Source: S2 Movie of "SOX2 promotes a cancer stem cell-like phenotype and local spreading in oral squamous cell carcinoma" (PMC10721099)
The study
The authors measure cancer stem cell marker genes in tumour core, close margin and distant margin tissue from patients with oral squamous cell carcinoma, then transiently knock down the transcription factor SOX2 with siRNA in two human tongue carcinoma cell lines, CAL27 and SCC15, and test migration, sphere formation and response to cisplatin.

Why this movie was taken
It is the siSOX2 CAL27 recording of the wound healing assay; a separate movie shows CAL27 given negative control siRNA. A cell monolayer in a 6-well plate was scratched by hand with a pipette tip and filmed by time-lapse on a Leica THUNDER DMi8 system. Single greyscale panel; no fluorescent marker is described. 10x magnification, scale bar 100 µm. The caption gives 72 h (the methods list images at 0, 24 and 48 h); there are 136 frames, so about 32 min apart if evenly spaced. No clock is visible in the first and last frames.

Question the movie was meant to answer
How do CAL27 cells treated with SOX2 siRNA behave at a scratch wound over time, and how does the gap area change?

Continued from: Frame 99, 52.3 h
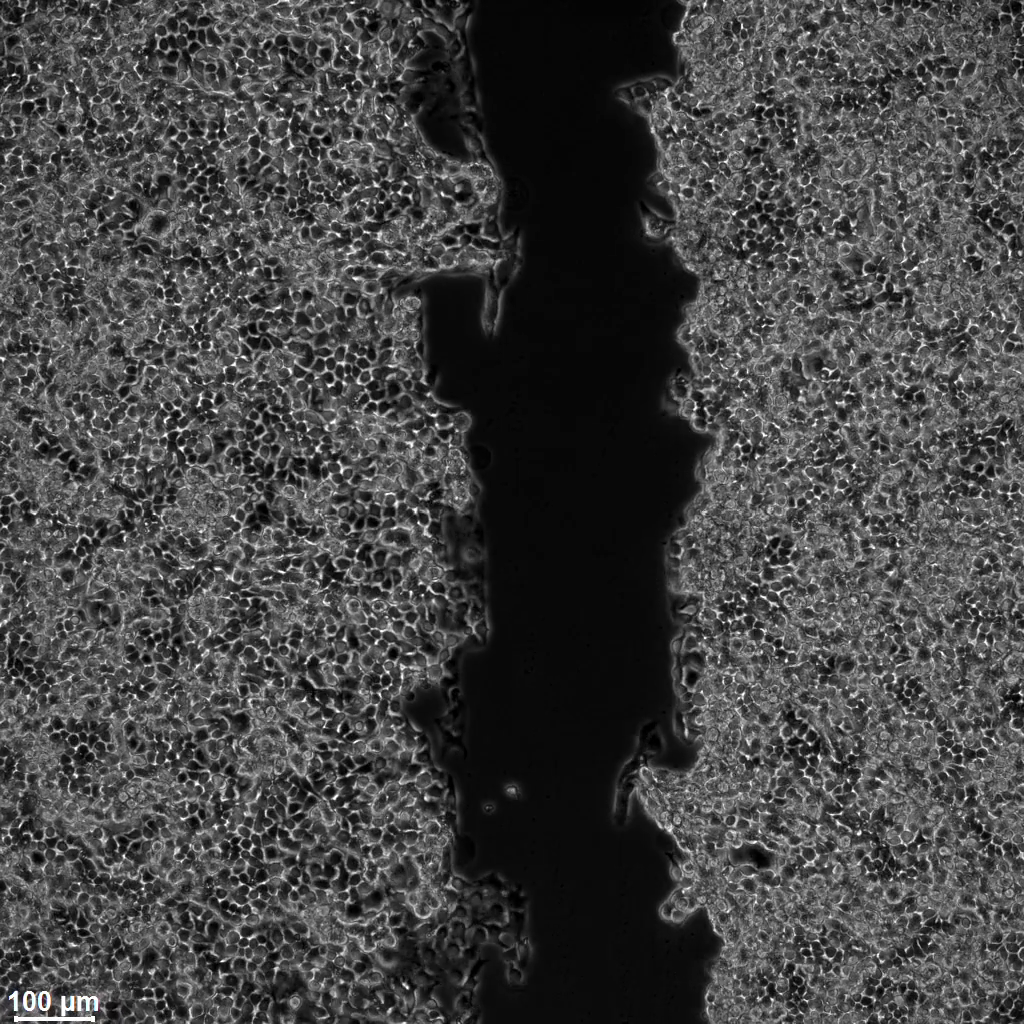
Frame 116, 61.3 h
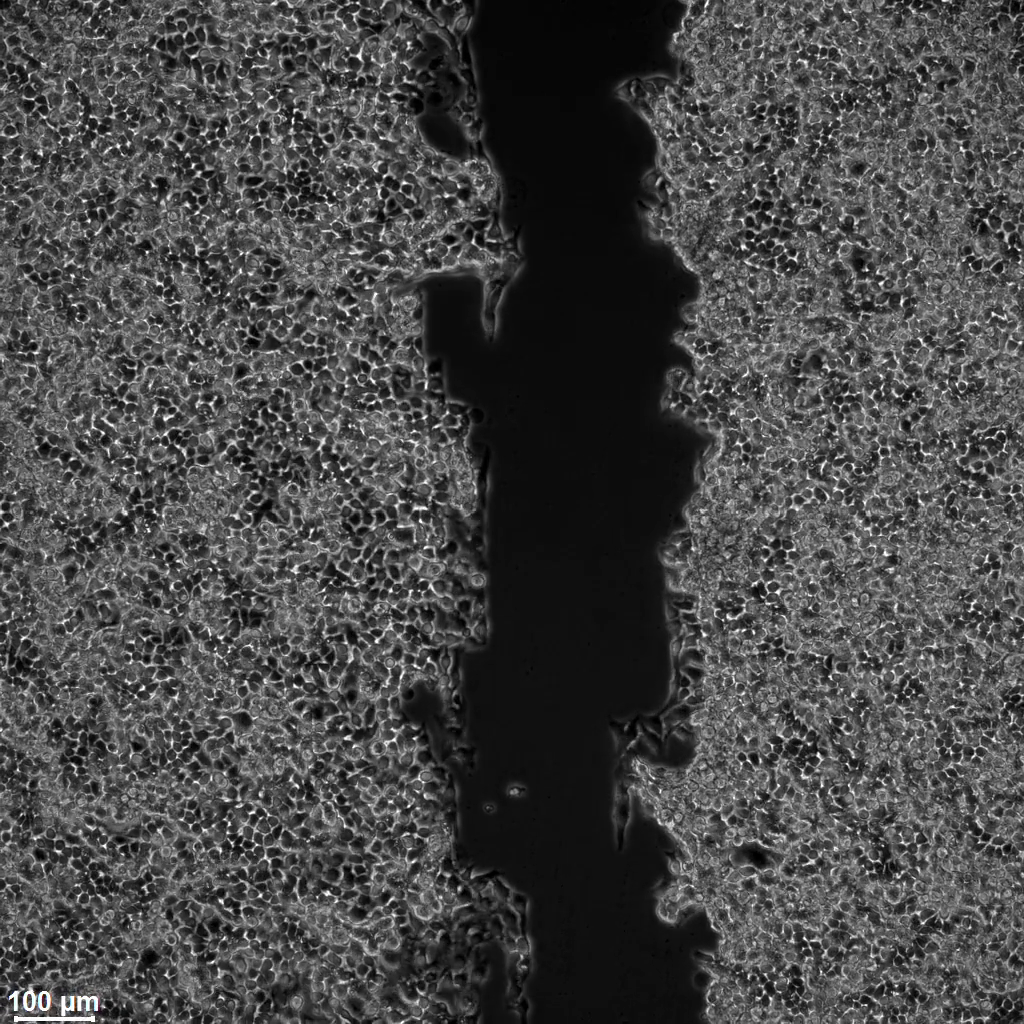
The sheet has almost stopped closing the wound. The gap averages about 215 µm, a loss of about 1-1.5 µm per hour, and the upper margins and finger hardly move. Cells remain tightly packed, so supply still does not seem limiting.

Edge cells remain motile but mostly move along the gap. At the heaped margin, the edge above sends a thin process toward the outgrowth's upper arm; they touch at about 56 h and close off a pocket by about 58 h, into which cells then begin to spread. The outgrowth's lower arm lengthens about 25-30 µm. The opposite lower lobe also sends elongated cells at least 50 µm along the wound. These cells may grip neighbours better than bare plate, but adhesion is not visible.

Pockets along the mid-margin gain cells, extending the bridge-then-fill pattern, and division contributes: one thinly spread cell at the edge rounds up brightly near 54 h, splits into two within about half an hour, and the daughters flatten in place as several distinct cells come to fill that strip. Cells here still divide while the front stands nearly still.

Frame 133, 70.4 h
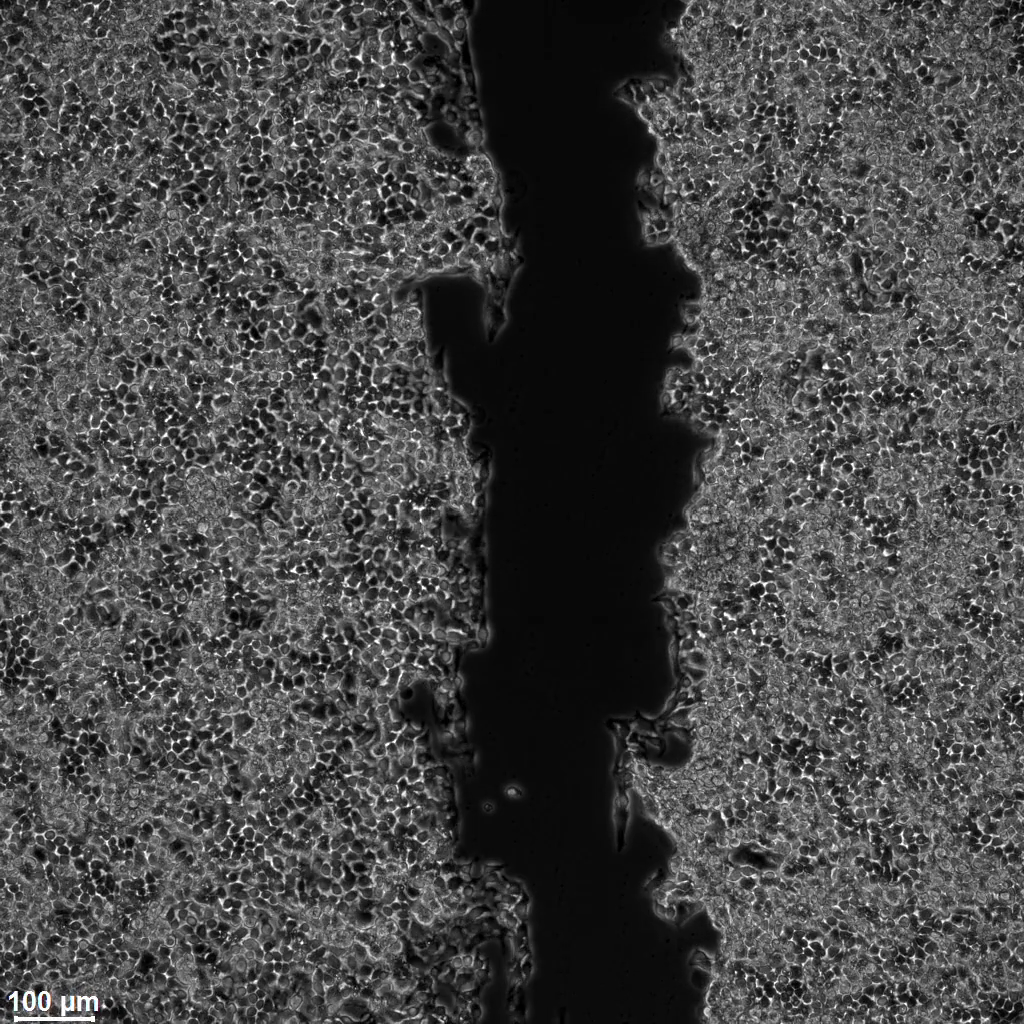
The sheet has effectively stopped closing the wound. The gap averages about 210 µm, shrinking by only about 0.6 µm per hour, and the finger, the straight mid-margin edge and the heaped margin's outgrowth hold nearly fixed positions. About 55% of the original gap has closed, most of it in the first two days.

The long processes have stopped too: both the finger's process and the outgrowth's lower arm end where they did at 61 h, so even movement along the wound has largely faded. The remaining activity is infilling. The upper pocket shrinks as distinct cells occupy much of it, and the recess below the finger becomes smoother, while the outgrowth's enclosed pocket and the mid-margin pocket remain open.

Tightly packed cells still back both edges, and their spacing has narrowed slightly since the first day, so supply is not obviously limiting. Strong cell-cell cohesion, weak traction, poor substrate or ageing medium could all hold the front. A fading knockdown would be expected to relieve a SOX2-specific block, yet no recovery appears; SOX2 levels are not measured here, and only the control can show whether this plateau is specific.

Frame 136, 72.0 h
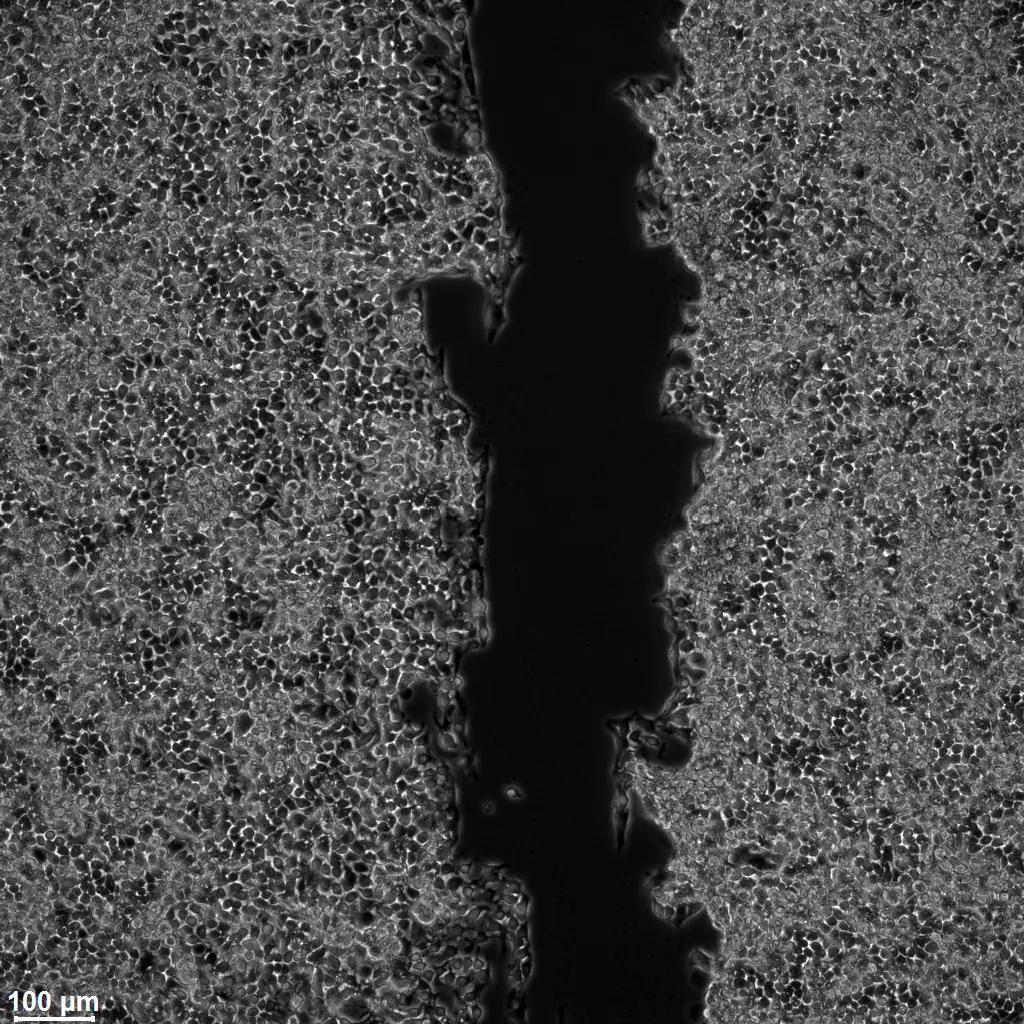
The sheet stays stalled, with no measurable advance at either margin in this last 1.6 h. The gap still averages about 210 µm, roughly 45% of its starting width. At 1 µm per hour or less, real movement would be too small to see here, so this interval confirms the plateau rather than extending it much.

The front is held in place, not failing. The finger, the outgrowth's lower arm and the pockets behind the bridging cells keep their shapes, and the edge neither retracts nor sheds cells. Adhesions and junctions therefore probably still balance tension in the sheet, without enough net traction to pull it forward.

Over 72 h, siSOX2 CAL27 cells closed part of the wound, mostly collectively: fast at first, then through local leaders, divisions at the front and bridging, before stalling with a dense sheet behind. That points to limited forward migration, but crowding, medium or substrate could contribute, and attributing it to SOX2 requires the control movie.

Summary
CAL27 tongue carcinoma cells close a scratch mainly as a connected epithelial sheet: edge cells spread and crawl into free space, while junctions probably transmit their pull to the rows behind. From a gap averaging about 470 µm at 0 h, the siSOX2 sheet advanced fastest in the first 3 h (about 18 µm per hour), with the outer rows stretching and the deep sheet hardly moving. It then slowed to 4-5 µm per hour between 7 and 16 h, with a finger of elongated cells leading one margin. The opposite, scratch-heaped margin hardly moved until distinct outgrowths formed by 34 h. Edge cells extended along the gap from about 16 h and bridged recesses at about 37 h, helped by divisions of leading cells at 30-32 h; several enclosed spaces later filled with cells. Closure fell to about 3 µm per hour by 43 h and about 1 µm per hour by 61 h. At 72 h both edges were stationary, about 210 µm apart, with a dense sheet behind them. One cell travelled alone through the gap, at 27-33 h, before joining the front.

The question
SiSOX2 CAL27 cells move mostly collectively, slow progressively and leave the wound open. Compared with 0 h, gap area is reduced by roughly a quarter at 16 h, 40% at 34 h and just over half at 61 h; the 72 h frame is almost unchanged. The movie answers the descriptive question clearly for this one field, although rates assume evenly spaced frames. Whether SOX2 loss slows migration needs the control. In the control movie, measured the same way, about 45% of the gap remains at 34 h and under 30% at 61 h, against 58% and 46% here, and cells from the two sides meet in places. The control is already faster in the first 16 h, and it too slows late, so part of the deceleration is not specific to SOX2 loss. The direction fits slower closure after siSOX2, but these are single fields, the control sheet started less dense and with holes, and knockdown level is not shown. Replicates, matched density and SOX2 measurements over time are needed.

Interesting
1. The two margins differ although both received siRNA: one advanced about 170-190 µm, the heaped one about 65-85 µm. Scratch damage may therefore rival a treatment effect in size. I am confident of the difference, less of the cause. Test: compare scratches with removable-insert gaps, measuring each margin separately.

2. Late edge cells extend along the gap, and one front becomes strikingly straight (34-72 h). The lone cell also moved along the wound, at about 20 µm per hour, far faster than the sheet. Cells may follow scratch grooves or a boundary of stripped matrix (scratching is known to damage matrix, PMC12731330), or be held by an actin cable. Confidence in the cause is low. Test: recoat or use inserts; image actin, myosin and fibronectin.

3. Small spaces fill while the main gap stalls: the upper pocket shrinks, and a cell-poor patch deep in the faster sheet opens from about 7 h while the finger advances, peaks near 34 h and is gone by about 55 h. Tension behind the finger may have opened it; enclosed spaces may then close by neighbours spreading, purse-string contraction or division, needing less traction. A division was resolved in one filling pocket at 54 h. Confidence is moderate for filling, low for mechanism; the patch could have been one flat cell. Test: nuclear label, division block and myosin inhibition, in control and siSOX2 cells.

